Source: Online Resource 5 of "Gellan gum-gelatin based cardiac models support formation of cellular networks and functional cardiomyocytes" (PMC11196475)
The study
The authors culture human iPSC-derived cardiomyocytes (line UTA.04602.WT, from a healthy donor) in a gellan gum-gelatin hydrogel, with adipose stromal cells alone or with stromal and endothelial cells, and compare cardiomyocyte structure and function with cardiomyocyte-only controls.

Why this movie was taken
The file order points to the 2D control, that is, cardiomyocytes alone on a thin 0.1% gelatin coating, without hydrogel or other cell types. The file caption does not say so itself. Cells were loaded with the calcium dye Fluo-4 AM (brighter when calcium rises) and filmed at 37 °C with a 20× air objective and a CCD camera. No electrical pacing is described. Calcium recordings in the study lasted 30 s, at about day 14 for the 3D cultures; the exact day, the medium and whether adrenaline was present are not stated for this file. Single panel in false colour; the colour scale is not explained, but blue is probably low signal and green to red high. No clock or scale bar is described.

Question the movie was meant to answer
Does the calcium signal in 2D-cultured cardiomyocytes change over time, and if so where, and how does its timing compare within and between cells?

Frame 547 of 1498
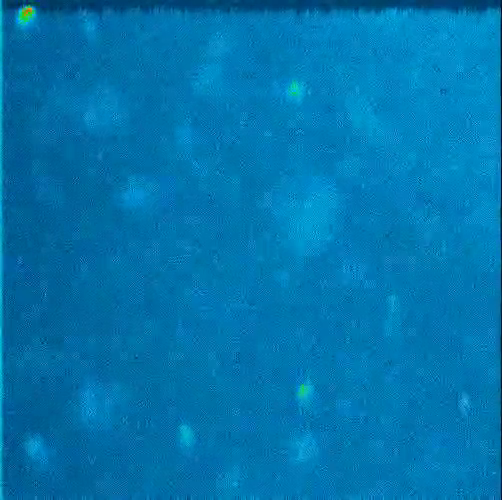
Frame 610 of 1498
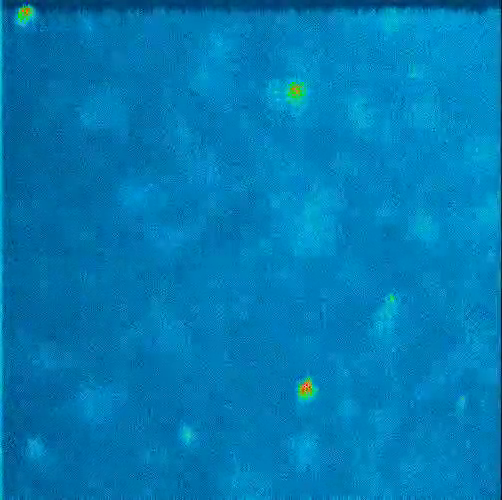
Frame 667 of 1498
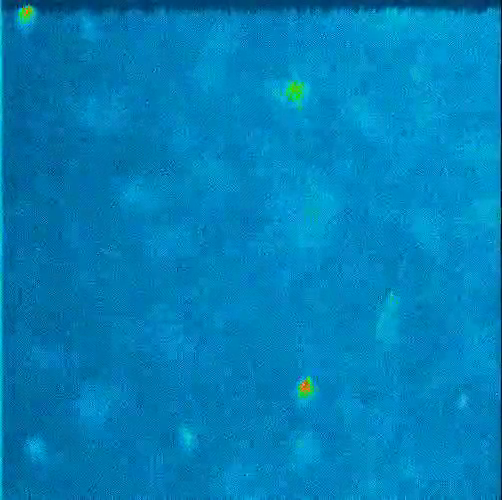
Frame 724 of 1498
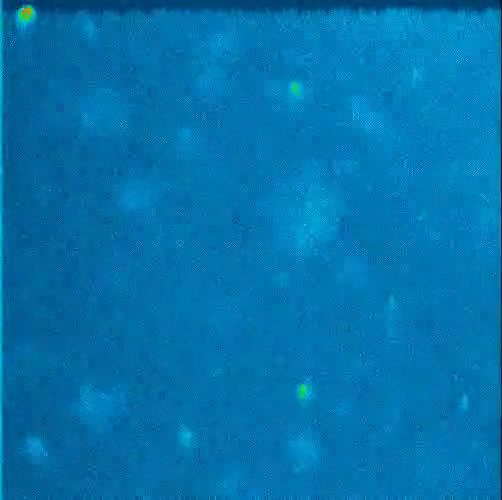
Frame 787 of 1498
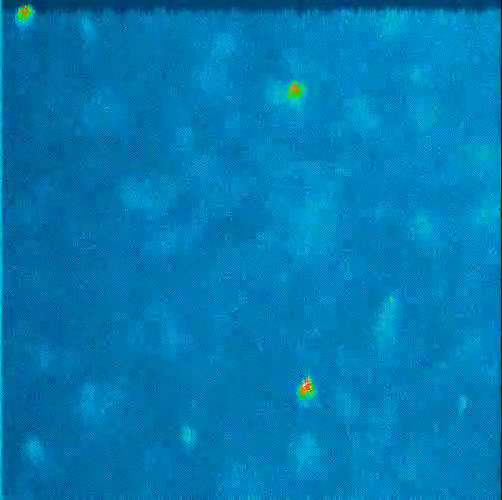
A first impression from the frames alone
Sawtooth rhythm: about ten beats of gradual speeding, then a one-cycle step to a slower rate that keeps slowing. Seen: onsets in the notes are about 61 frames apart near frame 500 and about 52-53 apart near 940-996. They are still about 55 apart up to 1107, then jump to about 66 in one cycle and lengthen to about 69 by the end. The kymograph of the left dim layer shows the same crowding of bands followed by wider gaps. Established: membrane and calcium clocks set the spontaneous rate, and rest after overdrive usually begins slow and then recovers. Inference: the asymmetry (slow speeding, sudden slowing) suggests that an accelerating lead site lost control to another site, or that the coupled clocks reset. Simple overdrive suppression fits poorly, because the cells slow further after the step instead of recovering. Thermal drift or bleaching would be expected to act smoothly, so they do not easily explain the step.

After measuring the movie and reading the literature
Heart-cell culture speeds up gradually, then abruptly slows
In one roughly 30-second recording, human heart cells beating on their own sped up by about a quarter over some 14 beats, eased slightly, and then slowed in a single beat; this fits beat-rate wandering already known in such cultures, and the cause cannot be read from this movie.

The finding concerns when unpaced human iPSC cardiomyocytes fire. I timed 24 calcium upstrokes in two bright sites, one elongated cell, two areas of dim layer and the whole field. The same course appears in 6 of 6 regions, though they share one recording. Intervals shorten from about 66 to 52 frames over some 14 beats, rise to 56 over two, jump to 66 in the next, and finish at 69. The 10-frame jump is five SD of the other 21 changes, and far above the 0.3-frame timing error.

The first reader's observation holds, with trims. The speed-up is longer and less even than ten beats, slowing begins two beats before the step, and the last three intervals are flat. 'Sawtooth' implies repetition; one cycle was filmed. None of the three other movies that could be timed shows a lasting step, and no second 2D recording exists. The 3D monoculture file has one isolated long pause.

A timing artefact is unlikely. A changed frame spacing would stretch each transient, but half-width stayed at 12.3 and 12.1 frames while the interval grew 25%. The picture is continuous through the long gap. Frames lost only in diastole of the fast beats cannot be excluded without original timestamps.

The cause is untested. A change of leading site could alter the order in which regions rise. One analysis suggested a left-right change. A half-field test did not: the difference was -0.06 frames, while it detected a planted delay of one frame but not half a frame. A large left-right change is therefore absent, and a small one or a distant source is open. A change of state in one source is equally possible. Simple overdrive suppression fits poorly, but only five beats follow the step. Temperature, medium change or light could bend the slow part and were not tested; they hardly make a one-beat step.

The source paper mentions only synchronous calcium release in this 2D control, data not shown. Its figures show the 2D control as stained cells and plot rates for 3D cultures alone. Correlated wandering of beat intervals is published for this very cell line, and abrupt changes of origin, with longer intervals at larger changes, for murine sheets, the nearest result I opened. I found no print record of this exact ramp and step, but one example in one movie is a new case of known beat-rate variability. It serves mainly as a caution: a rate taken from one interval here would range from 43 to 57 beats per minute, inferring 50 fps. Minutes-long voltage mapping with frame timestamps would decide.

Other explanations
1. Uneven frame spacing, dropped frames or splice (about 0.04). Against: constant transient width; no near-identical consecutive sampled frames; no picture jump in the long gap; in the 15 diastoles from beat 8 the largest frame change is 6.8-8.3 against medians of 6.4-7.3, with none out of line at the step; no such step in files 3 and 4, same frame count. Not excluded: frames lost only in diastole during the fast beats, where nothing moves to reveal them. Needs original timestamps.
2. Compression. Sharper frames recur about every 249 frames, none between 1107 and 1172. Unlikely for timing; limits delay mapping.
3. Temperature or medium drift (about 0.1). Medium was changed to preheated medium before recording; a heating plate is used. Could contribute to the ramp; a 10-frame change in one beat fits poorly. Untested.
4. Excitation light (Methods: 340/380 nm) or dye (about 0.05-0.1). No dose comparison. Untested.
5. Adrenaline. Recordings were made before and 3-5 min after it; this file's state is not given. Addition within the recording is not described.
6. Overdrive suppression. The five intervals after the step do not recover (66 to 69), so the simple form fits poorly; five beats cannot exclude slow recovery.
7. Independent random intervals: rejected. Correlated, heavy-tailed wandering is not rejected; it is the leading explanation.
8. Stray light making regions look synchronous. Widths differ between compact sites and elongated cell, so those are not one copied signal; the dim layer could be partly scattered light.

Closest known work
Nearest: PMC9541716 (opened, passages), murine cardiomyocyte monolayers on microelectrodes. Long-range correlated intervals, abrupt unpredictable changes of origin, and longer intervals with larger changes of activation pattern. Same: spontaneous culture, wandering rate. Differs: murine, electrical mapping; no ramp-then-step in the passages read. Left as new: one example of this course in human 2D cells.
PMC6403385 (opened, passages): same iPSC line (UTA.04602.WT) and Tampere group; correlated intervals, successive-interval r from -0.02 to 1.00, global trends removed before analysis. Differs: aggregates; no single step described in the passages read.
PMC5106508 (opened, passages): same line, fractal interval correlations at baseline. No step in the passages read.
PMC8920264 (opened, passages): pacemaker translocations in 2D stem-cell cardiomyocyte cultures, with stable periods between. Measures location, not a ramp of rate.
PMC8178324 (opened, passages): interbeat intervals of clusters against single cells; clusters do not follow the fastest cell.
PMC6773847 (opened, passages): beat-rate variability under drugs.
PMC5684290 (abstract only): model in which the stable cell sets rhythm.
Mandel et al. 2012: cited title only, not read.

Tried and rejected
- Sustained uneven frame spacing: rejected by transient width.
- Sampling every 3rd frame as source of the step: rejected, 0.3 frame error.
- Independent random intervals: rejected.
- Change of activation direction: block-template gradient p=0.018 and pattern permutation p=0.0005. Not accepted, because late beats share nearly one sampling phase (2.4-2.6 of 3), the permutation ignores serial dependence, and that method's own planted 1-frame control was only marginal (p=0.048). Half-field test: fast against late p=0.64-1.0, phase-matched p=0.09-0.28; planted 1 frame detected, p=0.005. Averaged maps gave low correlation fast-late (0.25) and higher early-late (0.52), which leans toward a change but carries the same phase confound.
- Width or amplitude against interval: no significant relation (smallest p 0.063, site 2 width). Against a perfectly constant shape: early site-1 tails are longer (W25 20.8 against 16.7 fast and 16.5 late), and the late layer tail is shorter (14.2 against 16.4), opposite to frame stretching.

